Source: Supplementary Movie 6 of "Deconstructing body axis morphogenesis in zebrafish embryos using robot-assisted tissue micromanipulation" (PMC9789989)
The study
The authors cut tail explants (somite 11 to the end of the tailbud) from zebrafish embryos at about the 15-somite stage with a robotic microsurgery platform. They damage chosen tissues and film growth, somite formation and the segmentation clock, the cellular oscillators that control somite formation.

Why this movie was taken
It belongs to experiments in which a pulsed UV laser ablates the posterior presomitic mesoderm (PSM), the tissue that forms somites, on both left and right sides. One explant is shown in a single panel. Yellow is Her1-YFP, a transgenic reporter of the segmentation clock gene her1; no other channel is shown. Filming began some time after ablation. The printed clock runs from 00:00 to 07:55, most likely hours:minutes, with about 5 min between distinct frames. Scale bar 100 µm. The microscope (probably light-sheet), orientation and ablated region are not labelled in the frames.

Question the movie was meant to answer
Where is Her1-YFP signal seen in the explant after bilateral posterior PSM ablation, and how do its brightness and position change over time?

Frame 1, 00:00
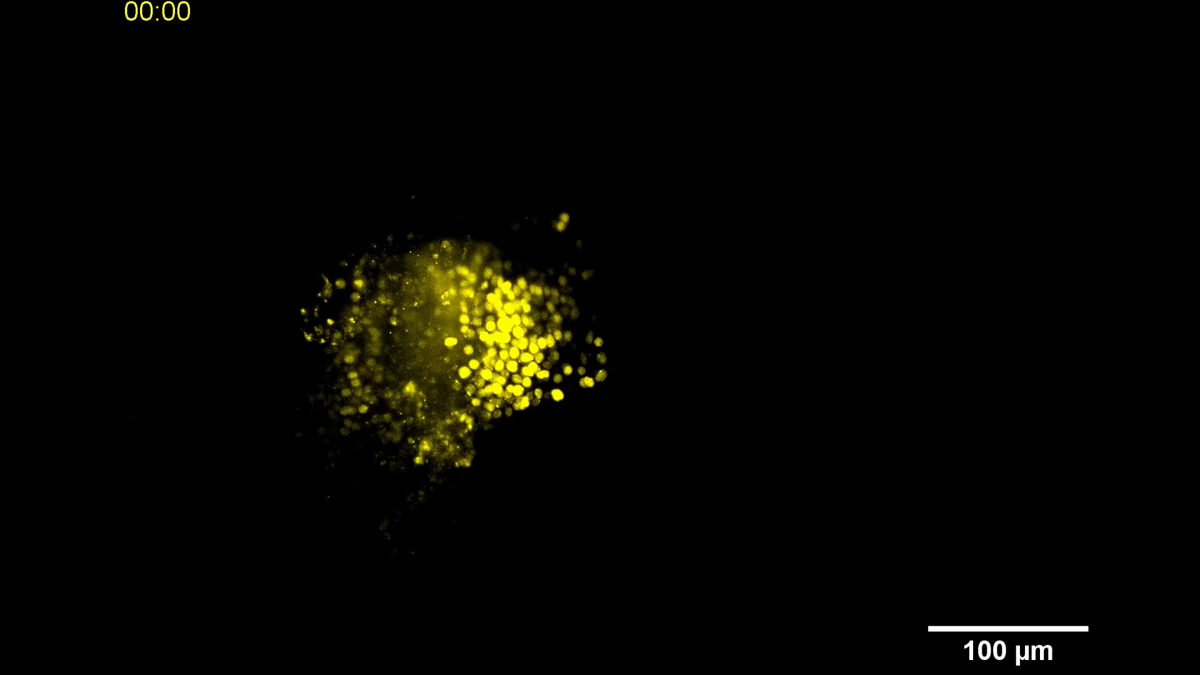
The zebrafish tail explant holds tailbud progenitors that feed paired strips of presomitic mesoderm (PSM) beside the midline notochord and neural tube. Her1 is a transcriptional repressor that shuts off its own gene; because the protein is short-lived, repression lifts and the cycle restarts, about every half hour in intact embryos. Delta–Notch signalling keeps neighbours in step, so expression normally sweeps from the posterior toward the anterior PSM, where it slows and stops as each somite is set. Removing posterior PSM on both sides tests whether the remaining cells keep cycling, and whether waves can still travel without that tissue.

At the start of filming, cells on both sides of the wound contain Her1-YFP. The H2B-mCherry movie of what appears to be the same explant (Supplementary Movie 5) shows a nucleus-poor gap about 70 µm wide between the trunk and a rounded tailbud piece. The packed, strongly labelled group, roughly 60 by 90 µm, is PSM left as a stump on the trunk side of this gap; its round bright nuclei have recently made Her1. Dimmer nuclei lie across the gap, on the near margin of the tailbud piece, either at another phase or expressing less. The haze between them mostly fills the gap and is probably laser-damaged tissue, debris or autofluorescence. Trunk cells farther anterior have nuclei but no Her1-YFP, as expected once cells leave the clock. One frame cannot show cycling; that requires nuclei to dim and brighten again.

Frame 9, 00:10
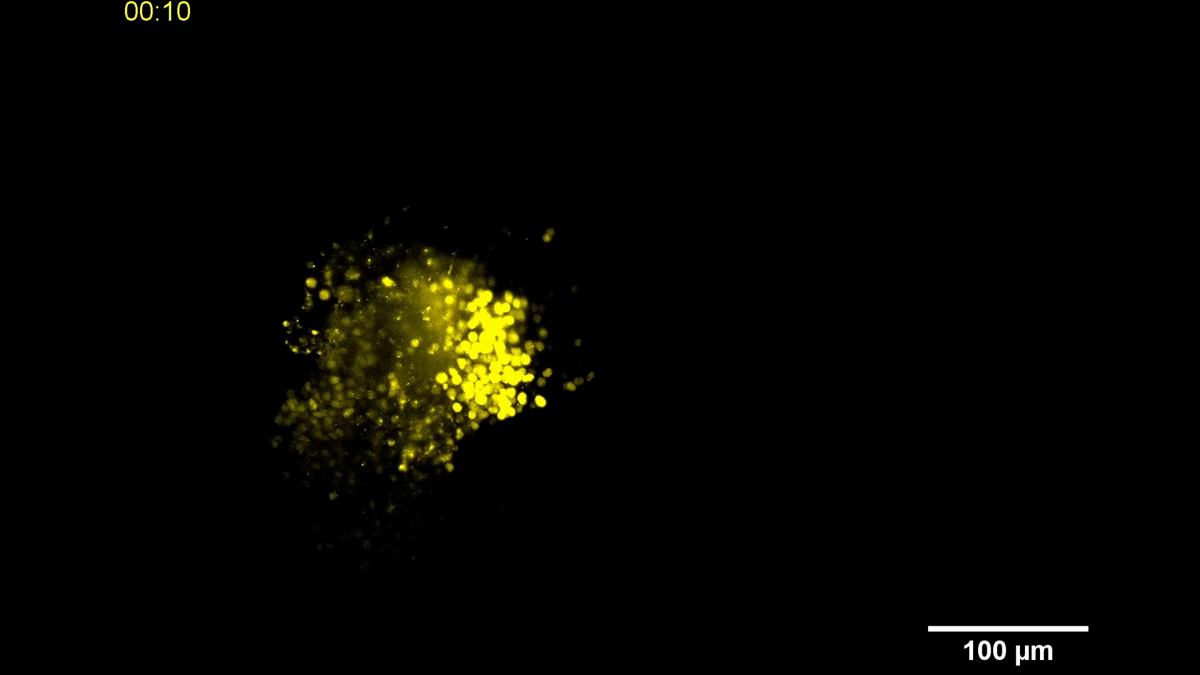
Her1 is now changing in different directions in different cells. In the PSM stump on the trunk side of the gap, nuclei facing the gap stay at or rise to the display limit, while nuclei on the opposite, anterior margin fade steeply, so the high-Her1 domain narrows toward the gap. That anterior margin is not a free edge: in the H2B-mCherry movie it adjoins nucleus-rich trunk tissue that lacks Her1. Its cells have probably stopped making Her1 and are degrading what they had, as the most mature PSM would on leaving the clock, while less mature cells beside the gap still accumulate it.

Across the gap, a field of weakly labelled nuclei appears in the tailbud piece, reaching toward its far end, where few were visible before. This is probably new synthesis at a different clock phase. The explant also shifts by about 10 µm, so tilt or a change in focal depth could bring some nuclei into view. Ten minutes is only about a third of a normal cycle; no group has yet dimmed and brightened again, so continued oscillation remains unproven.

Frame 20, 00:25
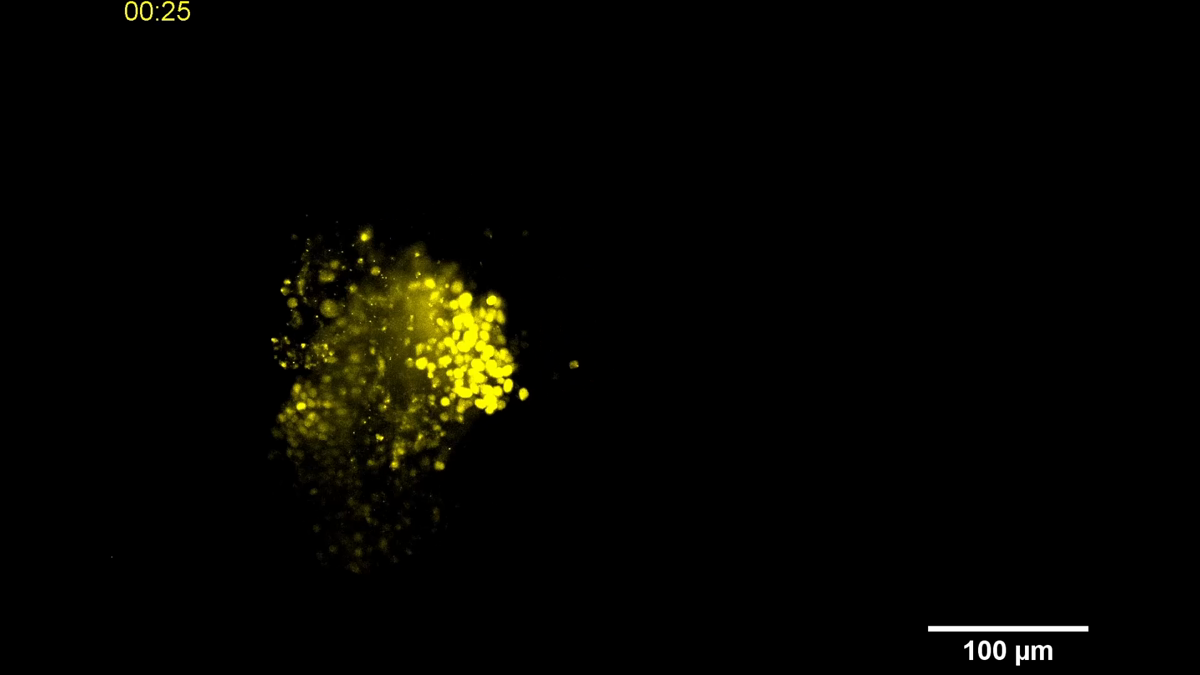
The PSM stump keeps Her1 high beside the gap while its more anterior cells shut down. Most gap-facing nuclei stay near the display limit, so they have been high for about 25 minutes, most of a normal cycle; the anterior third is now almost dark and the middle is dimming. A naturally slow anterior PSM cycle, or cells reaching arrest one row after another, would both do this, though saturation could hide a modest decline in the brightest nuclei. The edge of high Her1 thus moves posteriorly, opposite to a normal clock wave, which favours progressive arrest. The stump and the tailbud piece both shift by several micrometres, but the gap between them stays about 70 µm wide, so compaction does not explain the narrowing.

Across the gap, weakly labelled nuclei brighten and multiply out to the far end of the tailbud piece, peaking around 00:20–00:25. The H2B-mCherry signal there is nearly steady over those ten minutes, so new Her1 synthesis explains the rise better than a change of focus. No group has yet completed a cycle.

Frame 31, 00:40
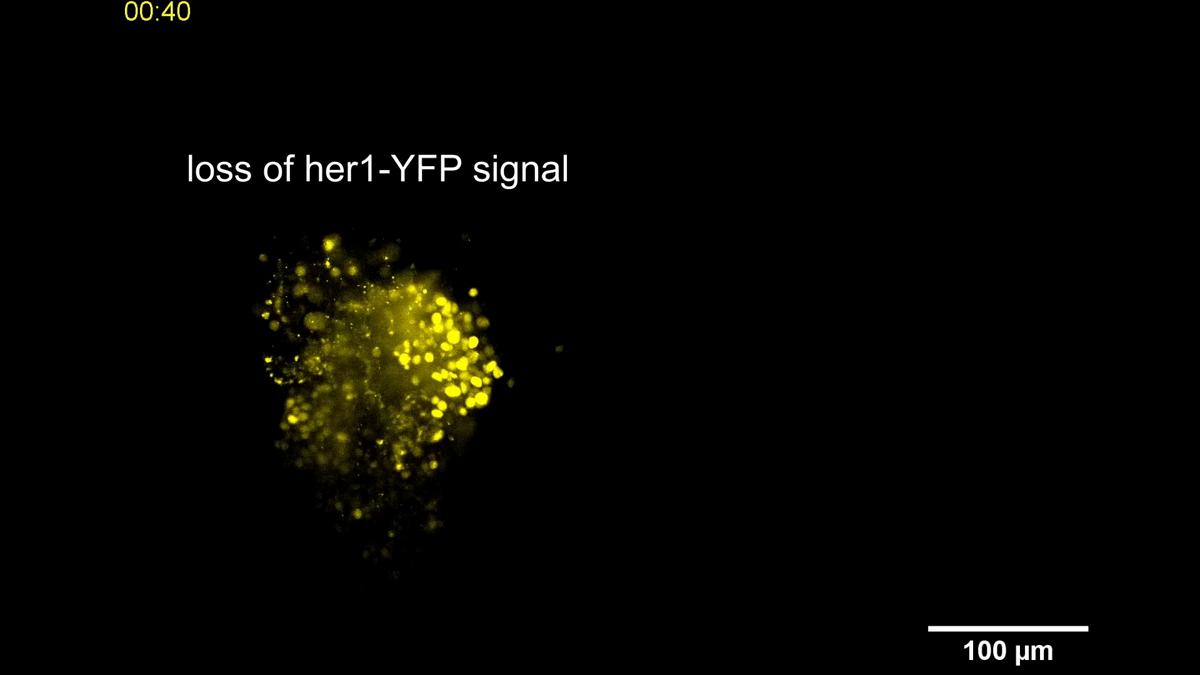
Her1 is now falling through the PSM stump, from its anterior side toward the gap. By 00:40 dark gaps separate nuclei that were tightly packed at the display limit; the anterior third is dark, the middle nearly so, and the remaining bright nuclei lie mostly beside the gap and ventrally. These cells have probably shut off *her1* and are degrading the protein. Neighbours dim at somewhat different times, so the front is ragged, but it has a direction. The H2B-mCherry signal holds steady in the same tissue, so nuclei are not being lost or leaving focus as Her1 goes.

At the far end of the tailbud piece, the weakly labelled nuclei that peaked near 00:20–00:25 fade again, completing one weak pulse.

The authors mark this as loss of Her1-YFP, and their caption says signal is lost when the wave front passes the ablated region. In the clock-and-wavefront model, cells stop oscillating as a posterior-moving front passes them [PMC8821593], and removal of Tbx6 by Ripply ends clock-gene expression in zebrafish [PMC10102234]. The directed loss fits that reading, though the movie reports neither protein, and a clock trough is excluded only if these nuclei do not brighten again.

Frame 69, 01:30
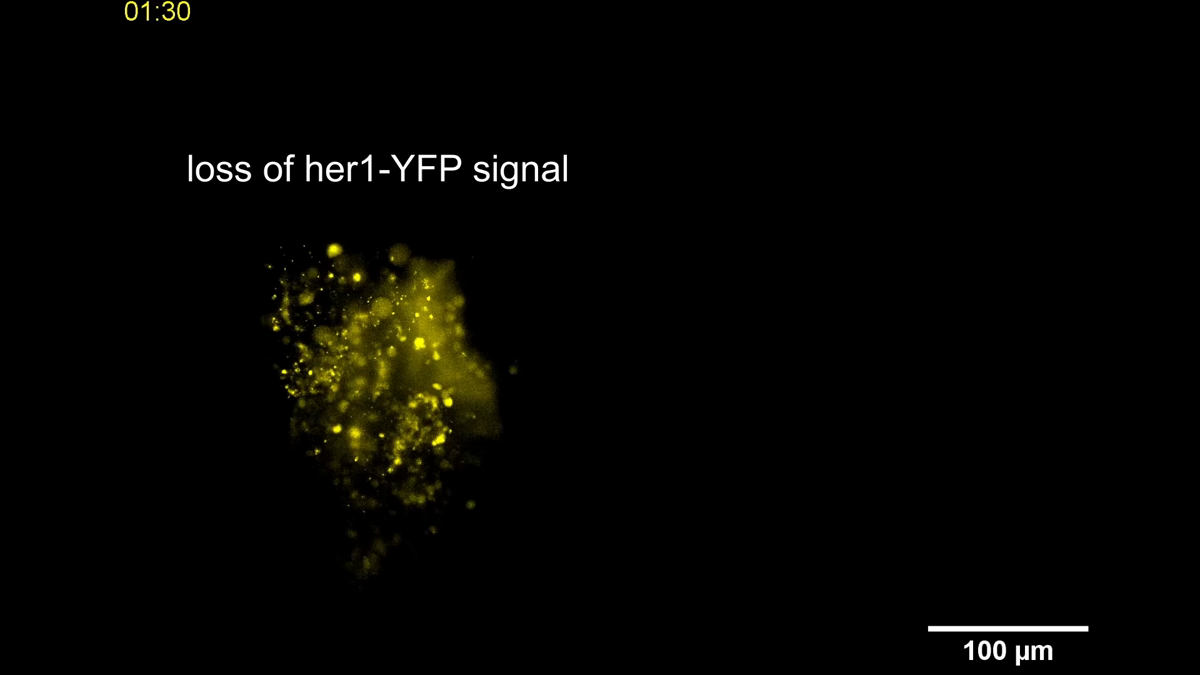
The PSM stump now loses nearly all its nuclear Her1. Its mean signal falls about sevenfold between 00:40 and 01:30, and the last bright nuclei lie beside the gap and at the ventral end, farthest from where the loss began. The front of shutdown has therefore crossed the whole stump, about 50 µm, in a little over an hour. Nuclei labelled by H2B-mCherry remain in the same tissue at a steady level, so the cells are still there; general bleaching, tissue loss or defocus do not explain the change. Arrest and differentiation of the remaining anterior PSM is the simplest reading, although early cell death cannot be excluded.

Smooth haze persists in the gap alongside, and persistent specks and clumps there do not behave like cycling nuclei; they are probably debris or autofluorescence. No second pulse follows in the stump.

The tailbud piece, by contrast, keeps cycling weakly. A small cluster at its far end brightens from about 00:50, peaks near 01:15 and then weakens, about 55 minutes after the first weak pulse, while its H2B-mCherry signal barely changes. The marked loss of Her1-YFP is thus a loss of the strongly expressing cells, not a stop of the clock everywhere.

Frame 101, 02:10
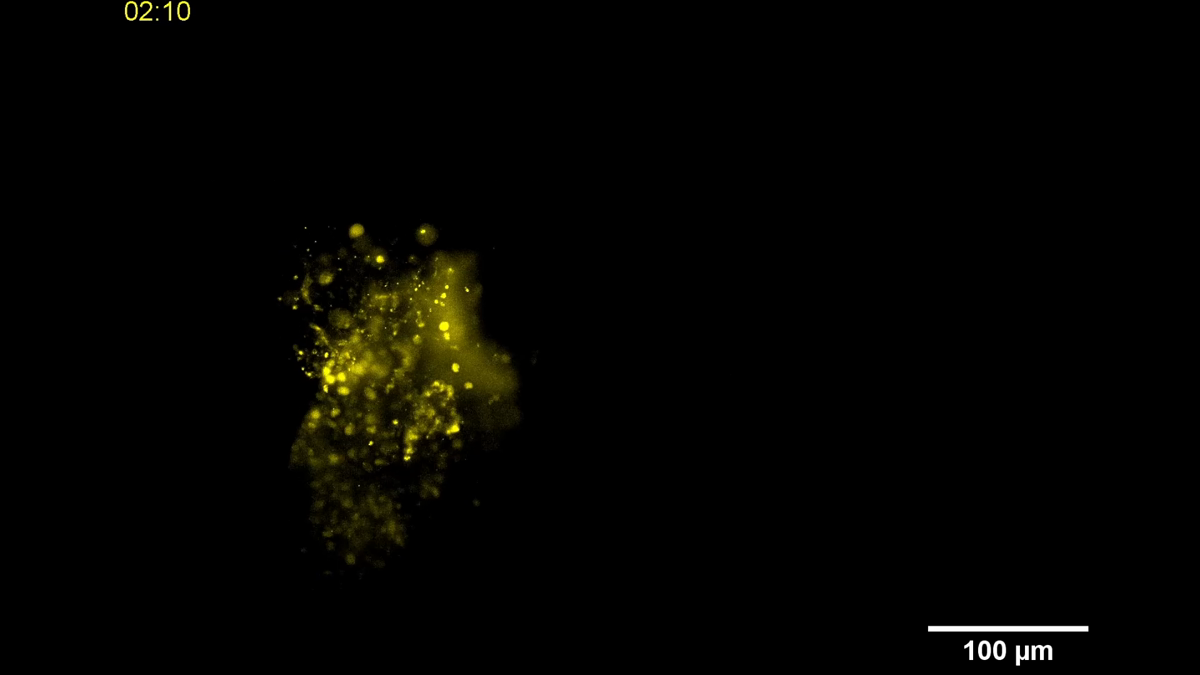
Cells of the tailbud piece switch Her1 on again, in the third and, over most of the piece, strongest pulse since filming began. The faint far-end cluster nearly disappears by about 01:40; weak nuclei then emerge from 01:50 and by 02:00–02:10 form a field roughly 60 by 75 µm. H2B-mCherry there changes much less than Her1-YFP, so this is renewed *her1* expression rather than refocusing. The pulse comes about 45–50 minutes after the previous one.

At the same time several round nuclei on the gap-facing margin of the tailbud piece brighten to the display limit between 01:45 and 02:00. They sit beside bright debris specks but lie over nucleus-containing tissue and rise too quickly to be debris alone, so they are probably the first PSM cells of this piece to reach high Her1. In cultured PSM cells, peak Her1 rises and the period lengthens over successive cycles as they mature [PMC11643631]. By that logic, the strongly expressing stage was missing for a while because the tissue that should have supplied it was ablated; cells of the tailbud piece may only now be reaching it.

The stump on the trunk side stays dark, so expression is returning only posterior to the gap. The authors' loss label is gone at 02:10.

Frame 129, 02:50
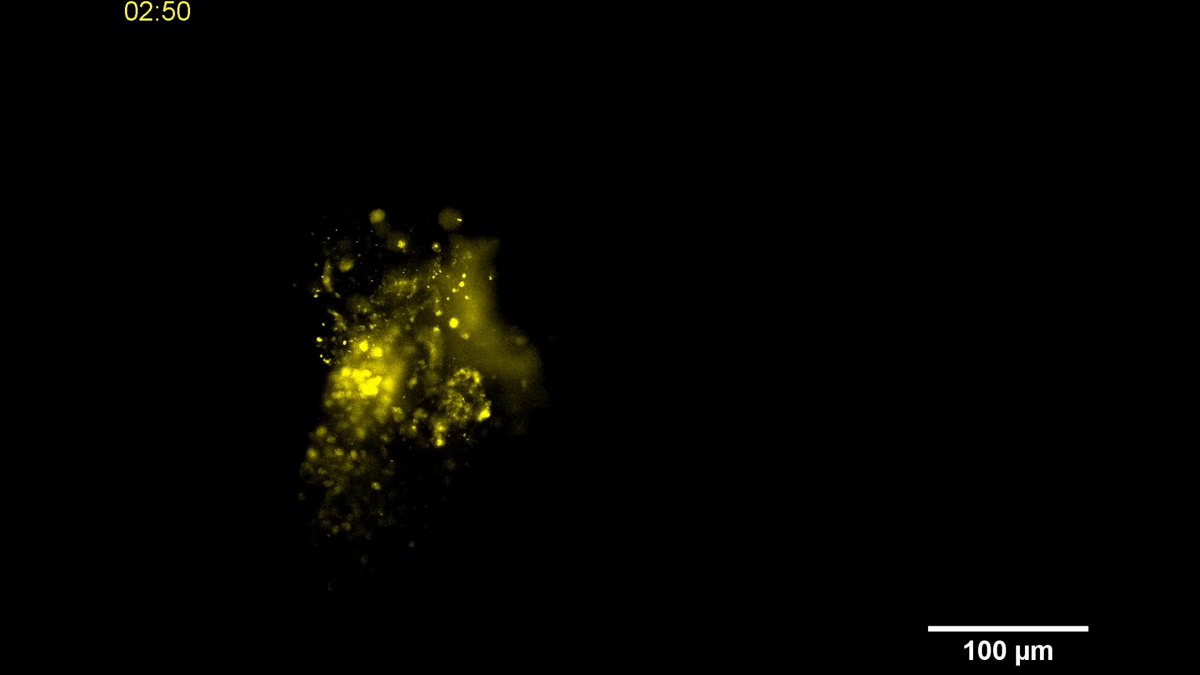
Surviving cells of the tailbud piece now carry a strong Her1 wave away from the far end and start another behind it, the clearest cycling so far. Far-end nuclei lose Her1 by 02:20 while nuclei nearer the gap brighten. By 02:30 the high-Her1 domain occupies this inner tissue, and by 02:50 it narrows to an intense patch at the gap-facing margin, near the display limit. Behind it, weak nuclei reappear from 02:40 and form a new field by 02:50.

The domain travels roughly 70 µm, well beyond the 9 µm drift of the tailbud nuclei. Cells probably pass through the same phase in turn rather than migrating with the signal. The far end is the tip of the tailbud piece, so the wave runs from posterior to anterior as in intact embryos, and its slowing and narrowing resemble waves entering anterior PSM. Successive far-end onsets are about 50 minutes apart. Explanting alone slows this clock: unablated tailbud explants cycled every 42.5 ± 11.4 minutes at 26 °C, against 27 minutes in embryos [PMC4803185], so injury need not be the cause.

No nuclear Her1 returns in the stump across the gap, so cycling remains regional.

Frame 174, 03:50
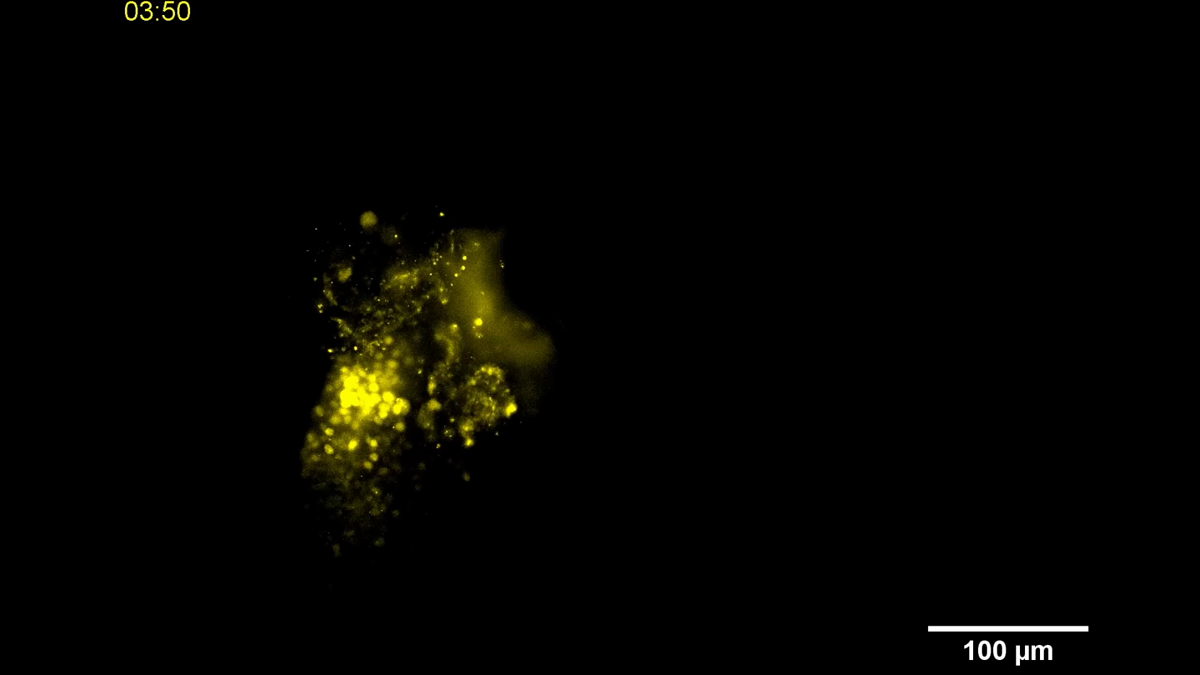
The surviving PSM completes a second strong Her1 wave and begins a third, so its clock is cycling repeatedly. The weak far-end field at 02:50 brightens on its inner side by 03:10 while its outermost nuclei fade. By 03:20–03:30 the far end is almost dark, and strongly labelled nuclei fill the inner tissue, facing the gap, as a broad domain. That domain then contracts to a compact patch as weak far-end nuclei return from 03:40 and form a field by 03:50. Far-end onsets are now about 50 and then 60 minutes apart, which supports a slow but working clock.

The inner tissue never goes fully dark between waves; probably the slow anterior end of one wave overlaps the arrival of the next, though saturation hides the details. Relative to the nuclei of the tailbud piece, the final patch lies about 12 µm closer to the far end than its predecessor. The arrest zone may therefore be retreating posteriorly; in-plane drift does not explain the shift, although tilt could. A few nuclei behind the domain stay bright after their neighbours dim, perhaps out of phase. The stump across the gap still shows no nuclear recovery.

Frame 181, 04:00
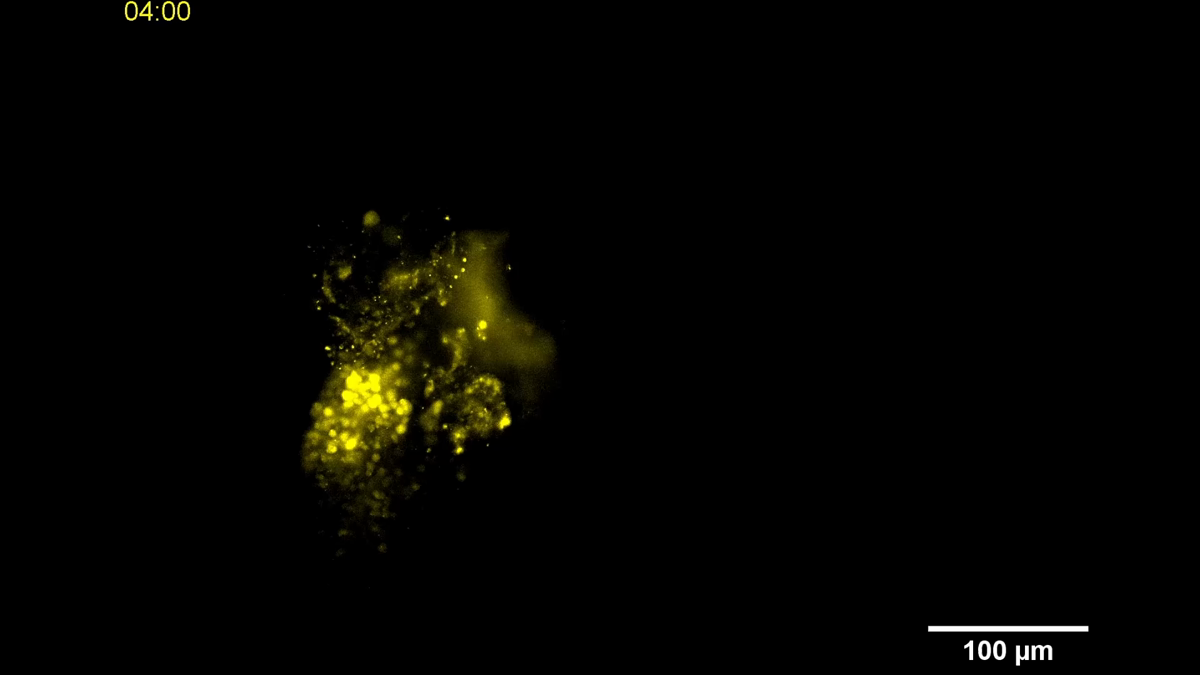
The third strong Her1 wave now builds in the surviving PSM directly behind the second, before the second has cleared. Nuclei in the band between the compact inner patch and the far-end field brighten through 03:55 and 04:00, especially along the outer flank. Meanwhile the patch loses some of its saturated nuclei and opens gaps between them. Its cells are probably starting to degrade Her1 as cells behind them resume synthesis, which supports the earlier suggestion that successive waves overlap in the inner tissue.

The isolated nuclei that stayed bright behind the patch are now being joined by their neighbours, so they may be out of phase or early members of the new wave. Far-end nuclei remain weak, with little change in level, so the gain is mainly in the middle of the tissue.

The inner patch barely moves, and debris shifts only a few micrometres, so drift alone poorly explains the brightening, though focus could add to it. The stump across the gap still shows no nuclear recovery.

